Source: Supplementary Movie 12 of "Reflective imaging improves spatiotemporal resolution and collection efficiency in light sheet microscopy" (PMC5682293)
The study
The authors place living samples on mirrored coverslips, so that a light-sheet microscope collects direct and reflected views together, then combine the views by computer (deconvolution). They test this on cultured cells and C. elegans embryos.

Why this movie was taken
It is the functional imaging test in a thick, moving specimen. A late-stage (three-fold) C. elegans embryo, free to move in its eggshell, expresses the calcium sensor GCaMP3 (brighter when calcium rises) from the nmr-1 promoter. The paper names the command interneurons AVA and PVC and their neurites in the ventral nerve cord among the labelled structures, and also mentions the nerve ring; the frames carry no labels for them. The strain also carries nmr-1p::DsRed, but this is a single-channel greyscale recording. Two 1.1 NA views were combined. Two panels show the same embryo: XY (left) and ZY (right), apparently maximum intensity projections. 50 volumes of 90 planes, one every 0.64 s, from 0 to 31.36 s. Scale bar 5 µm.

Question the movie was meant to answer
Can calcium signals be followed in both cell bodies and neurites while the embryo moves, and how do they relate to its movement?

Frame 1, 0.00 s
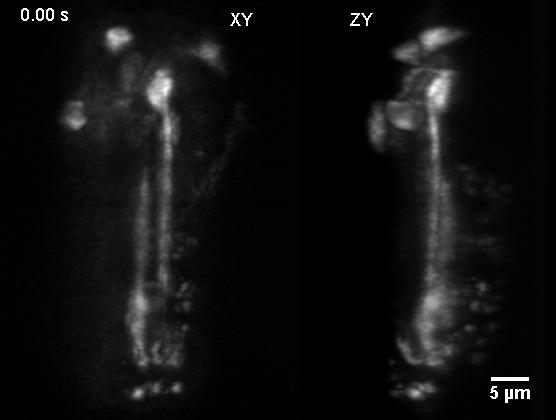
This embryo is a nearly finished worm, folded three times inside its eggshell, and its muscles can already bend and roll it. The nmr-1 promoter, from an NMDA-type glutamate receptor gene, puts GCaMP3 into a small set of neurons that includes the command interneurons. In larvae and adults, AVA, with its cell body in the head, drives backward movement, while PVC, in the tail, promotes forward movement. Both send long processes through the ventral nerve cord and synapse onto motor neurons. When such a cell depolarises, calcium enters through voltage-gated channels and GCaMP3 brightens. The experiment asks whether this happens in cell bodies and neurites before hatching, and whether it accompanies movement.

At this moment several cell bodies are bright near one end of the folded embryo. One of the brightest continues into a long, straight neurite, and a second process runs beside it, probably both in the nerve cord. Near the opposite end the processes thicken and some curve, as expected where the body folds. The scattered dots there may be gut granule autofluorescence rather than neurons. One frame cannot separate high calcium from high sensor expression, so these brightnesses serve only as a starting point, and cell identities remain tentative.

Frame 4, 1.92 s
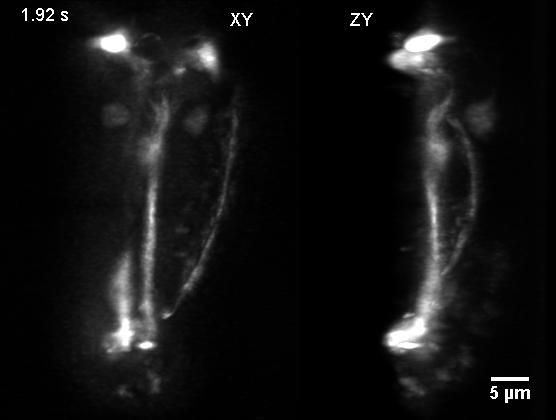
The embryo has begun a vigorous movement, and a pair of its head-end neurons probably undergoes a strong calcium rise with it. The cells barely shift until 0.64 s. By 1.28 s the bright cell body at the top of the cord is bent and blurred, and by 1.92 s a swelling lies on the cord about 6–7 µm farther along, probably the same cell, as expected if body-wall muscle contraction pulls the cord through the shell.

Between 0.64 and 1.92 s two cell bodies beyond that end of the cord rise about 2.3-fold, one to saturation, and the neurites at the opposite fold about double. Both cell bodies stay within 1 µm of where two dimmer ones lay from the start, so they are probably the same cells. Motion blur cannot explain this, because they were sharp and dim while still, which makes calcium entry through voltage-gated channels the best explanation. The rise is selective: the cord cell dims by about a third and other cell bodies stay dim. A change of view could still contribute, particularly at the fold. In late-stage embryos, backward movement has been reported to correlate with activity of the backward command interneurons (PMC9448323), so AVA is a candidate. Displacement of the cord appears before the strongest brightening, but 0.64 s sampling cannot show which drives which.

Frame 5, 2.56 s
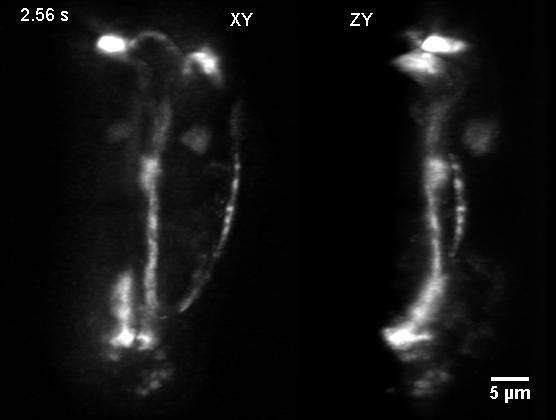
The embryo keeps moving, but unevenly. The swelling on the central nerve bundle, the two dim cell bodies and the short process near the far fold all slide about 2–3 µm toward that fold, while the two brightest cell bodies hardly shift. Either neighbouring segments are sliding past one another, or body-wall muscles are pulling the cord toward the fold while the tissue bearing the bright pair lags and stretches; in both cases the worm is not rolling as one piece.

The two bright neurons stay bright in nearly the same place, which fits a continuing calcium rise, though GCaMP3's slow decay could also hold the signal up after calcium entry stops. An arched process now links them, perhaps part of the nerve ring, which would make them head neurons.

The side neurite changes from smooth to beaded. In C. elegans, such beads are often en passant synaptic varicosities, where sensor or calcium could concentrate. Less motion blur, or movement between planes, could also produce this, so local calcium entry is unproven.

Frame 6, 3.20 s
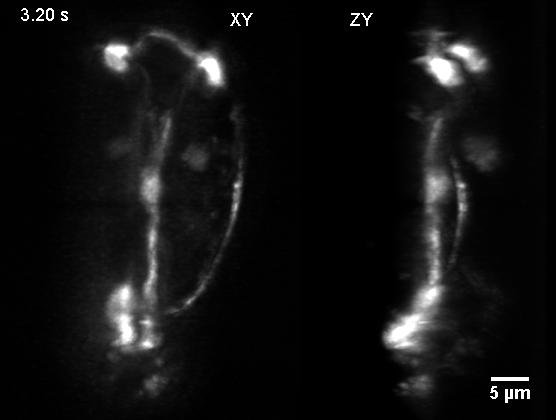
The embryo is still moving, and the segment holding the two bright neurons, nearly still a moment ago, now joins in. Both cell bodies shift about 1.5 µm toward the far fold and about 3 µm in depth, keeping their spacing and their arched link, so they probably sit in one segment that swings or rolls as a unit. The central nerve bundle barely changes depth, while its swelling and the two dim cell bodies slide another 2 µm or so along the same path, as uneven body-wall muscle contraction could produce.

Both neurons remain bright through this displacement while the dim cells stay dim, which favours sustained high calcium, or simply more sensor, over a brief change of view. The second neuron and the arch look brighter, but both are also sharper, so new calcium entry is uncertain. The side neurite bows and looks less beaded, which weakens local calcium entry as the cause of its beads. At the far fold, the "short process" now looks wide and lobed, so it may include a cell body.

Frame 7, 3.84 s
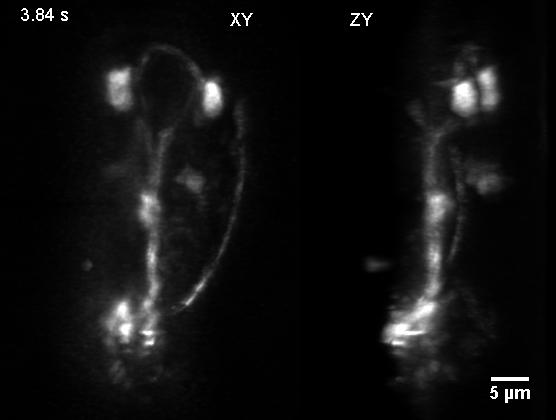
The embryo is probably pulling its head backward along its own body axis. Both bright neurons move about 3.5–4 µm toward the far fold, their fastest shift yet, and about 3 µm in depth, while the cord swelling moves a little over 2 µm. The far fold hardly advances, so cord tissue probably slides around it or shortens as muscles contract.

The arch now looks like a nearly complete loop whose two limbs converge on the cord, strengthening the case for a nerve ring flanked by head neurons. That fits AVA, though other nmr-1 neurons share this layout. These cells and the cord therefore appear continuous, with the head having lagged and now catching up.

Both bright neurons dim modestly, and the side neurite loses much of its signal except near the far fold. Calcium may be falling even as movement continues, but motion and changed orientation could also explain this. Striping at the far fold is movement between planes, so brightness there is unreliable.

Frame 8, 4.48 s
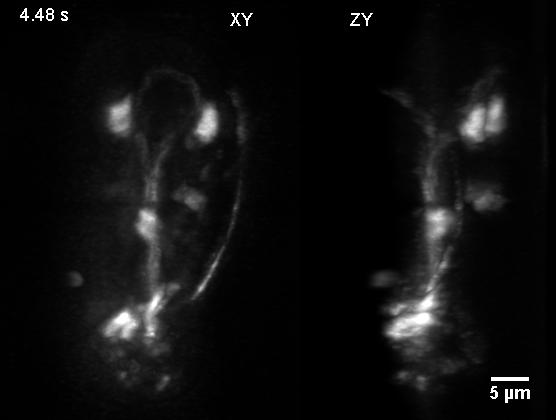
The embryo is still sliding backward along its body axis, and the head is now moving fastest. The nerve ring and both bright head neurons move about 4 µm toward the far fold, and the cord swelling about 2 µm, so the head end keeps catching up as tissue between them compresses or tilts. Both visible ends of the side neurite instead shift about 1 µm away from that fold. Opposite motion is expected if it lies in the neighbouring segment of a body sliding around the bend, although changing visibility could mimic this.

In depth, the apparent branch off the cord matches the side neurite's upper end in height, so it is probably that neurite curling past rather than a true branch. The swelling now looks compact, like a cell body; its place behind the ring fits AVG, another neuron reported to express nmr-1 (PMC4121140).

Both head neurons and the ring dim further while the swelling stays bright. That favours a cell-specific calcium decline, though reorientation and blur remain alternatives.

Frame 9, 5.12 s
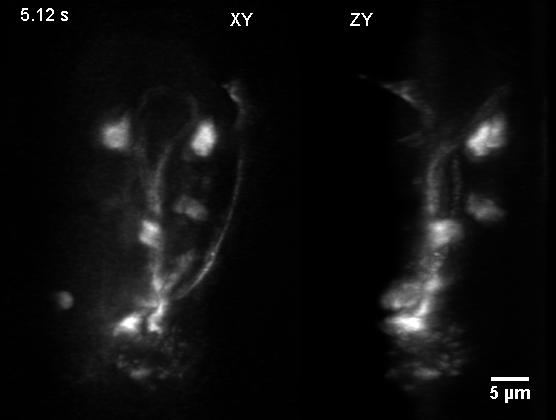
The embryo is still drawing its head backward, but the slide is slowing. The two head neurons move about 2–2.5 µm toward the far fold, compared with about 4 µm before, and the putative AVG cell a little over 1 µm, so the tissue between them keeps shortening or tilting.

Tissue also seems to be coming around the bend. A broad, lobed structure, probably one or more cell bodies, now lies between the cord and the side neurite, about 2–3 µm farther from the fold than the small stub seen there before. The side neurite's other end also reaches farther away. This strengthens the idea that the neighbouring segment slides the opposite way. The side neurite now appears to meet the cord at the fold, so it may be the same nerve cord continuing around the bend, though overlap in projection could mimic a join.

The ring fades further while the head cell bodies hold nearly steady. Calcium could be clearing faster from thin neurites, but motion blur dims thin processes most.

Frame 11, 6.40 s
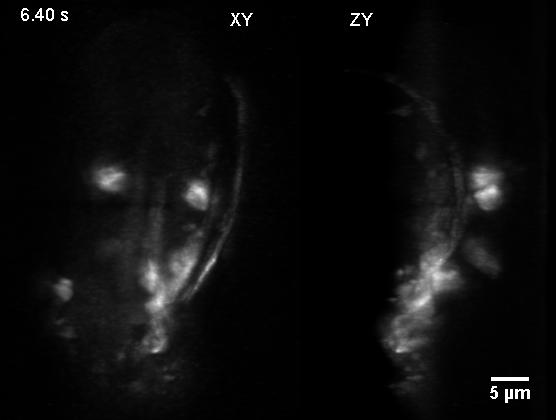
The embryo's slowing was only a brief lull: its head moved just 1–2 µm up to 5.76 s, then lurched backward. In the next 0.64 s one head neuron moved about 4 µm toward the far fold and the other nearly 6 µm, the fastest step so far. The putative AVG cell moved about 5 µm, so the head and anterior cord now travel together. Depth hardly changes, which favours sliding along the body axis over rolling. The head probably also swings, since one neuron outran its partner.

Beside the side neurite, the lobed structure enlarges and a process extends from it away from the fold, while a bright body at the fold disappears. Tissue feeding around the bend would explain both, though one of the dim cells now overlaps the lobes.

Neither head neuron brightens with the lurch. If they are AVA, sustained calcium could still support backward drive, but no new rise is evident. The ring and cord fade mostly through motion blur.

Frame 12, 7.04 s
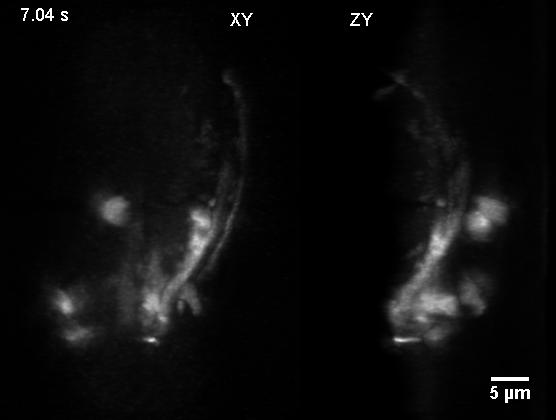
The embryo keeps drawing its head backward, and the cord beyond the bend now slides clearly the other way. The two head neurons move about 3–4 µm toward the far fold and the putative AVG cell about 3 µm. Beside the side neurite, the lobed tissue travels roughly 3 µm away from that fold and draws out into a thick band. In depth, this band runs continuously up from the fold, strongly supporting a body sliding around its bend. I suggested that the side neurite was the cord's continuation, but the thick band is the better candidate, with the side neurite probably a separate bundle alongside it.

One head neuron appears to touch the band from above, but lies about 5 µm away in depth. The pair has also separated slightly in depth, suggesting a small head roll.

Both head neurons dim modestly while the band brightens. Calcium may be falling in those cells, but blur and tissue entering view could explain both. The thin streak at the fold is probably movement between planes, not activity.

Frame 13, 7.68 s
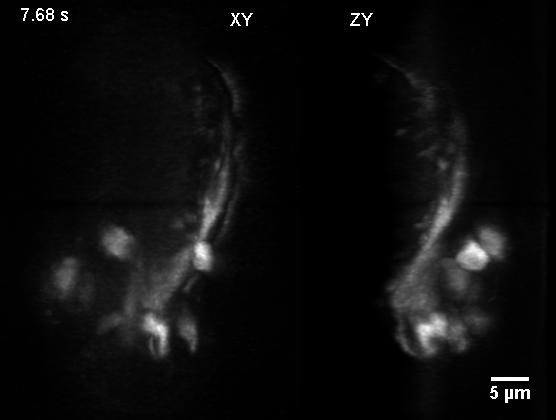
The embryo is still drawing its head backward, and one head neuron may now have a fresh calcium rise. Its two head neurons each move about 4–4.5 µm toward the far fold, but only the one nearer the side neurite brightens clearly, while its partner stays dim. Overlap with the cord cannot explain this, because the brighter cell is equally bright in depth view, where it stands clear of the cord. It is also sharper, however, and about 1 µm shifted in depth, so reduced blur or changed view could contribute. If the two are AVA left and right, which are electrically coupled in later stages (PMC7544903), such an uneven rise would be surprising.

The cord beyond the bend slides about 3 µm the other way. In depth, a thin process now curves around the fold between the cord and the putative AVG cell, which has moved roughly 3 µm to reach the bend. This supports a cord continuing around it. That cell looks brighter and hooked, but it probably bends or overlaps neighbouring processes there, so calcium entry is less certain.

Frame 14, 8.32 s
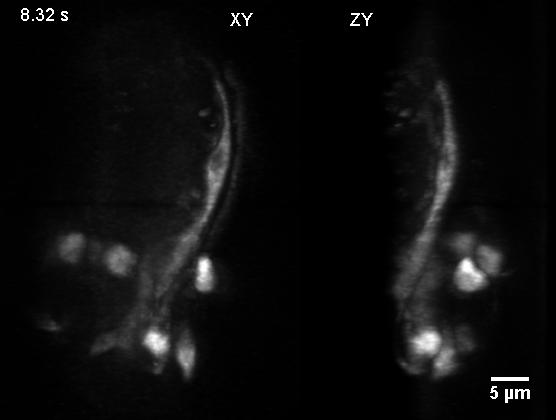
The embryo's head is still backing up, but more slowly, while the cord beyond the bend speeds up in the opposite direction. Both head neurons move a little over 2 µm toward the far fold, against about 5 µm for a second swelling, on the cord beyond the bend, travelling away from it. This suggests tissue compressed or slack around the bend is now being drawn out, consistent with the cord's smoother, extended form. A dim cell farther from the cord apparently moves about 4 µm away from the fold, so it probably lies in another body segment.

The brighter head neuron keeps its high signal now that it stands clear of the cord in both views, while its partner stays dim. This persistence favours a real, cell-specific calcium rise over overlap, although unequal sensor expression remains possible. The putative AVG cell is now compact and still bright, so its earlier hook was probably motion distortion. A neighbouring cell also brightens, but it is sharper too, leaving new calcium entry uncertain.

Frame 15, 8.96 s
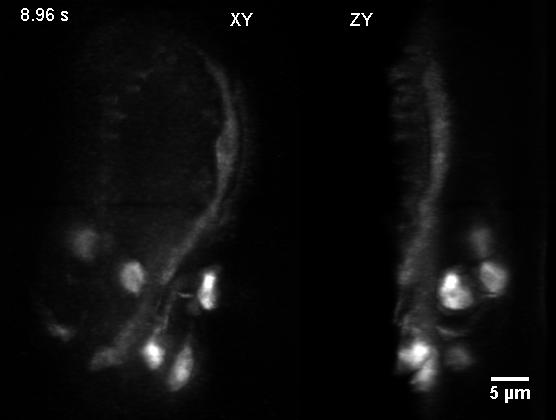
The embryo's head is now rolling about its long axis as it keeps backing up. The bright head neuron and the cell beside the putative AVG cell shift about 2–2.5 µm one way in depth, while the dim cell on the opposite flank shifts about as far the other way. The partner neuron, lying between them, moves sideways. This pattern fits a turn of perhaps 10–15°, as unequal contraction of the muscle quadrants could produce. That dim cell joins the roll but not the slide, so my placing it in another body segment is now less secure.

Sliding continues: head cells move about 2–3 µm toward the far fold and the cord swelling about 3 µm away, slower than before.

The bright neuron stays bright through the roll, favouring high calcium or more sensor over viewing angle. The partner and AVG's neighbour brighten slightly, but are also sharper. The cord dims along its length, probably through motion, since striping appears beside it. A thin process now emerges between the putative AVG cell and the cord, probably a neurite.

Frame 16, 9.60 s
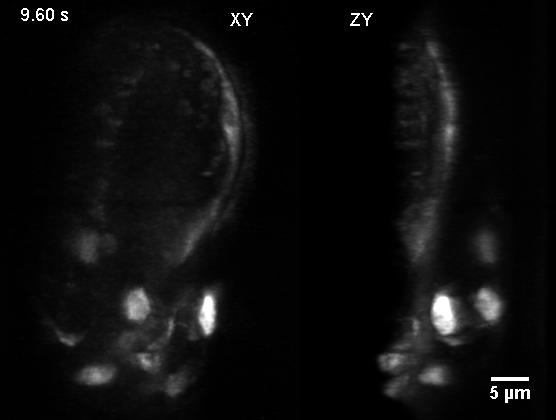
The embryo keeps drawing its head backward, and the tissue at the bend now twists or swings hard in depth. Both head neurons slide about 3–4 µm toward the far fold, while the cord swelling beyond the bend moves roughly 4 µm away from it. The putative AVG cell and its neighbour move only 1–2 µm along this path, but about 3–4 µm in depth, far more than either head neuron. Unequal contraction of the muscle quadrants could bend the body this way. The dim flank cell hardly moves, so a separate body segment again becomes plausible for it.

Both head neurons brighten, the brighter one by over 10% and its partner by nearly 20%, so a shared calcium rise becomes plausible. The partner hardly changes depth, which argues against a change of view for that cell. The brighter neuron's previously split outline, however, suggests motion had lowered its signal. The putative AVG cell and its neighbour dim sharply; GCaMP3 decays rather slowly, so their rapid displacement probably explains much of this. The cord near the bend also smears and fades. A cell body now stands clear beyond AVG, probably separated from overlapping cord rather than newly active.

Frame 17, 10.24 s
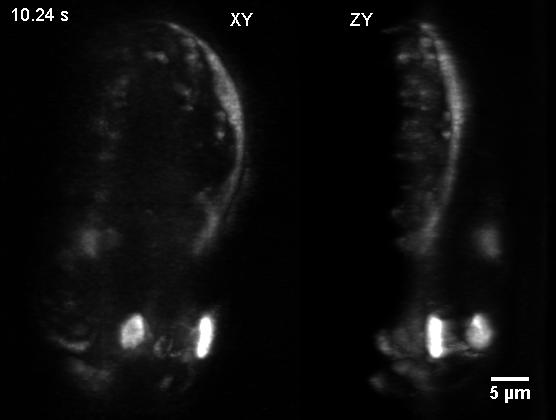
The embryo is still backing its head toward the far fold, and both members of the bright head pair may be gaining calcium together. They slide about 2.5–3.5 µm and shift together by 1–1.5 µm in depth, staying linked by thin processes, probably part of the nerve ring. The partner brightens by about 30%, and the brighter neuron strengthens to near saturation, which hides any larger gain. A shared rise would suit electrically coupled AVA cells. However, both neurons are returning toward the depth at which they were bright earlier, so depth-dependent detection could contribute. The brighter cell also narrows in depth, through movement during the scan or a turn that shows another profile, so its gain may be partly artefactual.

Beyond the bend, the cord swelling slides roughly 3 µm the other way and the cord looks smoother. The flank cell barely moves, supporting a separate segment.

The cell bodies clustered at the fold, including the putative AVG, smear and fade together within one volume. Rapid displacement, or movement partly out of the imaged depth, explains this better than simultaneous calcium clearance.

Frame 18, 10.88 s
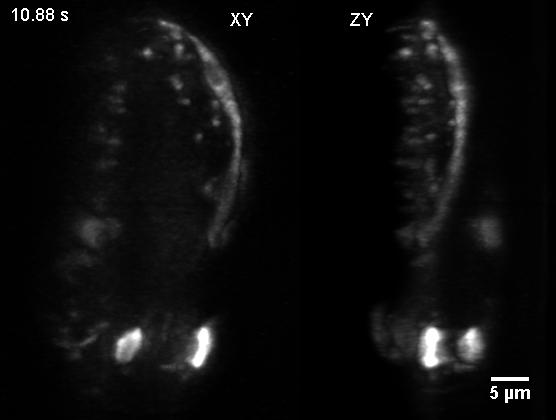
The embryo's backward slide is slowing, yet the bright head pair keeps its signal, so the apparent calcium rise outlasts the fastest movement. Both neurons move only about 1.5–2 µm toward the far fold, roughly half the previous step, while the cord swelling slides about 2 µm the other way. The flank cell now moves a little over 1 µm in that direction too, as expected if it lies in a separate body segment.

The brighter neuron remains close to saturation and keeps its narrow profile in depth, now with a waist, although it has slowed. Motion distortion therefore explains the narrow shape less well than a turned or flattened cell body. Its partner holds the level it had just gained, which keeps a shared rise plausible.

The cord swelling shows a dim centre with a brighter rim. GCaMP3 is largely excluded from nuclei, so this may be a cell body, although processes parting around an unlabelled cell, such as a motor neuron, could look similar; NMR-1 reporters were not seen in motor neurons (PMC4121140). The fold cluster remains smeared and faint, so its calcium cannot be judged.

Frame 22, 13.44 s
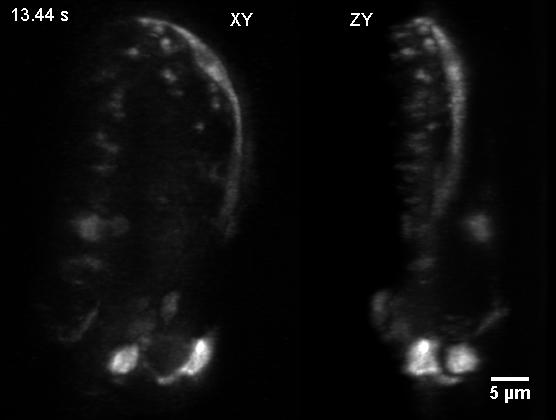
The embryo's backward slide nearly stalls for about 1.3 s, then resumes, and the signals of both head neurons ease down together. The cord swelling moves less than 1 µm until 12.16 s, then travels nearly 2 µm away from the far fold by 13.44 s; the head pair creeps only about 1.5–2.5 µm toward it overall. The pair and the flank cell also shift together in depth by just over 1 µm.

The brighter neuron loses its near-saturated look, mostly after 12.16 s, and its partner also dims by about 12% in brightness overall, dipping lowest at 12.80 s. Summed over each cell body, the two fall similarly, by roughly 10%. A shared calcium decline is possible, but a common change in depth or orientation would do the same. The narrow profile of the brighter cell persists while the head is almost still, so it was not motion distortion; the cell broadens in depth as it shifts, which exaggerates its apparent dimming.

With slower head movement, a curved process reappears between the pair, probably nerve ring; sharper imaging explains this more simply than new calcium. A cell body from the fold cluster emerges about 3–4 µm farther from the fold, as if it has rounded the bend. A thin process moving the same way separates from the partner in depth, suggesting that it lies in another segment.

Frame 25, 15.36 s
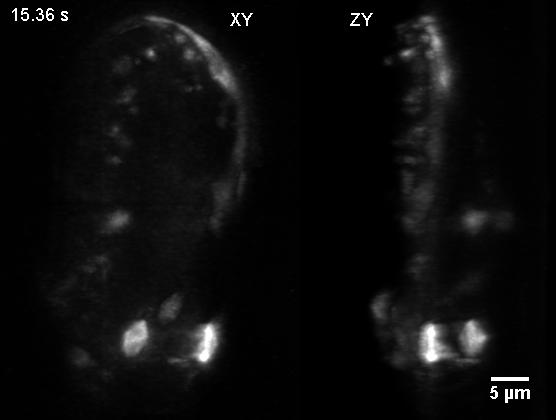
The embryo reverses direction. Its neurons hardly move up to 14.08 s, then the head pair travels about 1.5–3 µm away from the far fold while the cord swelling slides nearly 2 µm back toward it. Their opposed motion fits the body now sliding forward around its bend, better than the head simply turning the corner.

Part of the body also rolls. Two dim cells midway between the folds start side by side in XY, then overlap there as they separate by about 4 µm in depth, a turn of perhaps 60° or more. The head pair barely rotates, so the body may be twisting, or these cells occupy another segment, possibly the tail.

The brighter head neuron fades until 14.08–14.72 s, then looks near-saturated again while its partner changes little. In larvae and adults, AVA activity accompanies backward movement, so a rise now would be unexpected. The fade coincides with the cell broadening in depth and the recovery with its return to a narrow bar; summed over the cell body, the signal recovers by only about 16%. Changing profile therefore explains much of the swing, and renewed calcium entry remains unproven.

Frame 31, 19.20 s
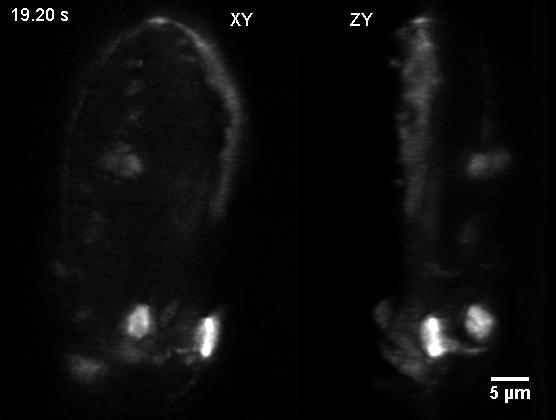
The embryo's forward slide nearly stalls at the head, while another body segment travels fast toward the near fold. The two dim cells between the folds advance 7–8 µm in two spurts, before 16.00 s and after 17.92 s, against about 1–2 µm for the head pair. They also partly undo their roll, mostly by 16.00 s. If they lie in the tail, it may be drawn up behind a nearly stationary head. A faint process extends from their depth toward the near fold, and a thin neurite becomes traceable along the flank. Tail neurons such as PVC are possible, but unproven.

The brighter head neuron stays near-saturated through spurts and pause, and its bar shape persists while it barely moves, so the bar is probably the cell's real profile from this angle, with sustained high calcium or abundant sensor. The signal does not track these movements. The cord swelling dims by about a third within one volume as the second spurt begins, and merges into a smoother band, so reorientation could explain its dimming as well as falling calcium.

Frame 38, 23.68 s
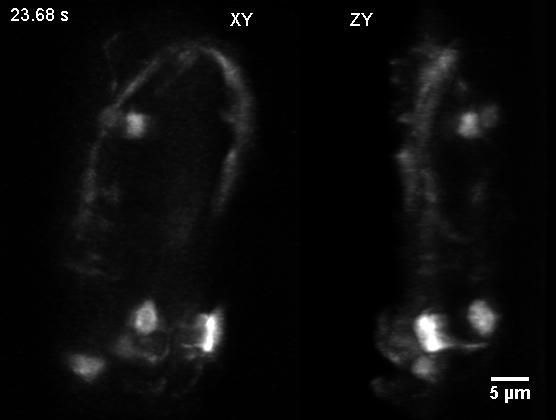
The embryo rests for about 2.5 s, then bends sharply at the near fold while its head stays anchored, and the two bright head neurons change in opposite directions. The two dim cells first drift about 2 µm toward the far fold, then reverse after 21.76 s and travel about 7 µm toward the near fold, whose apex swings sideways and inward by several micrometres. The bright head pair moves only about 1 µm. Contraction therefore seems local to the rear segments. One dim cell appears to touch the cord, but lies about 8 µm away in depth. Before the bend, their thin process slants toward the cord near that fold, as a tail neuron's route into the ventral cord might.

During the rest the brighter head neuron dims by about 15% while its partner gains about as much. As the bend begins, by 23.04 s, the partner abruptly loses about a fifth of its signal and the brighter cell starts to regain its own. Opposite calcium shifts tied to the bend are possible, but the partner's outline also changes, so slight turning of the head could contribute. A cell at the far fold brightens almost in place, mostly before the bend; calcium entry is plausible, but it also sharpens from a smear. The more prominent dim cell brightens during the fast slide, making blur reduction less likely, though reorientation could contribute. The cord's clearer limb probably reflects changed orientation.

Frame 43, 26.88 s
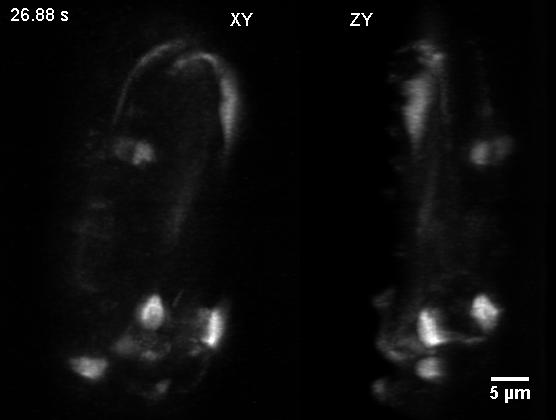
The embryo first finishes its bend, then abruptly slides in reverse around the near fold while its head stays almost anchored. Until 25.60 s the cord's arch flattens and the two dim cells hardly move. In the next 0.64 s these cells jump about 3 µm toward the far fold, then another 1–1.5 µm, while the cord swelling travels 3–4 µm toward the near fold. Rear body-wall muscles are probably shifting the folded body without moving the head, whose neurons move 1 µm or less.

The arch separates into two strands, so I was too quick to treat it as one continuous cord. A thin process above the dim cells keeps to their depth, as expected for their own neurite.

As the bend is released at 26.24 s, the two head neurons swap back: the brightest falls, by about a sixth by 26.88 s, and its partner brightens by about a fifth, the reverse of what happened when the bend began. Blur cannot easily explain opposite changes in nearly still cells, so cell-specific calcium shifts linked to posture are plausible. The partner also becomes more compact, however, and its summed signal gains only about 6%, so a slight turn of the head remains possible. The far-fold cell brightens earlier, during the bend, and then holds. The cord swelling also brightens, but bending and sliding reshape it, leaving calcium entry there uncertain.

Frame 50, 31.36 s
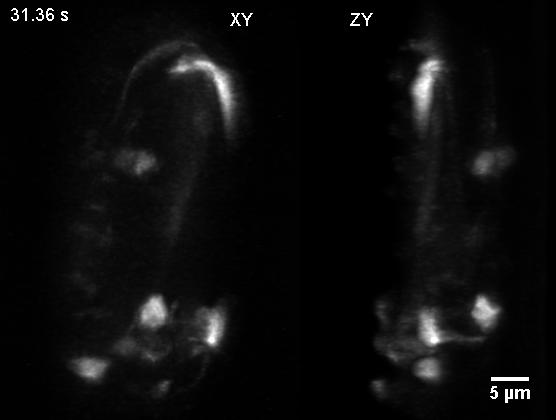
The embryo is nearly still, and neurites at the near fold now give strong evidence for a calcium rise in processes. The bundle slides only about 1.5 µm toward that fold over the whole interval, and less than 1 µm after 28.16 s. Its signal climbs almost entirely after that, about doubling and spreading prominently along the arched strand, with a peak near 30.72 s, while the neighbouring strand fades by about a third. Both views show the rise, so calcium entry is likely, perhaps from depolarisation of neurons whose processes share this bundle. They are probably interneurons, since NMR-1 reporters were not seen in motor neurons (PMC4121140). The bundle's width does not change as it brightens and its depth shifts by only about 0.6 µm, so compaction or reorientation is unlikely to explain a doubling, although the DsRed that could test this is not shown.

The response is not global: the brightest head neuron dips by about a tenth by 27.52 s and then holds steady, while its partner, the two dim cells and the far-fold cell stay nearly constant, all with displacements of about 1 µm or less. Calcium here is not simply following movement. The rise could precede another bend, but recording ends here.

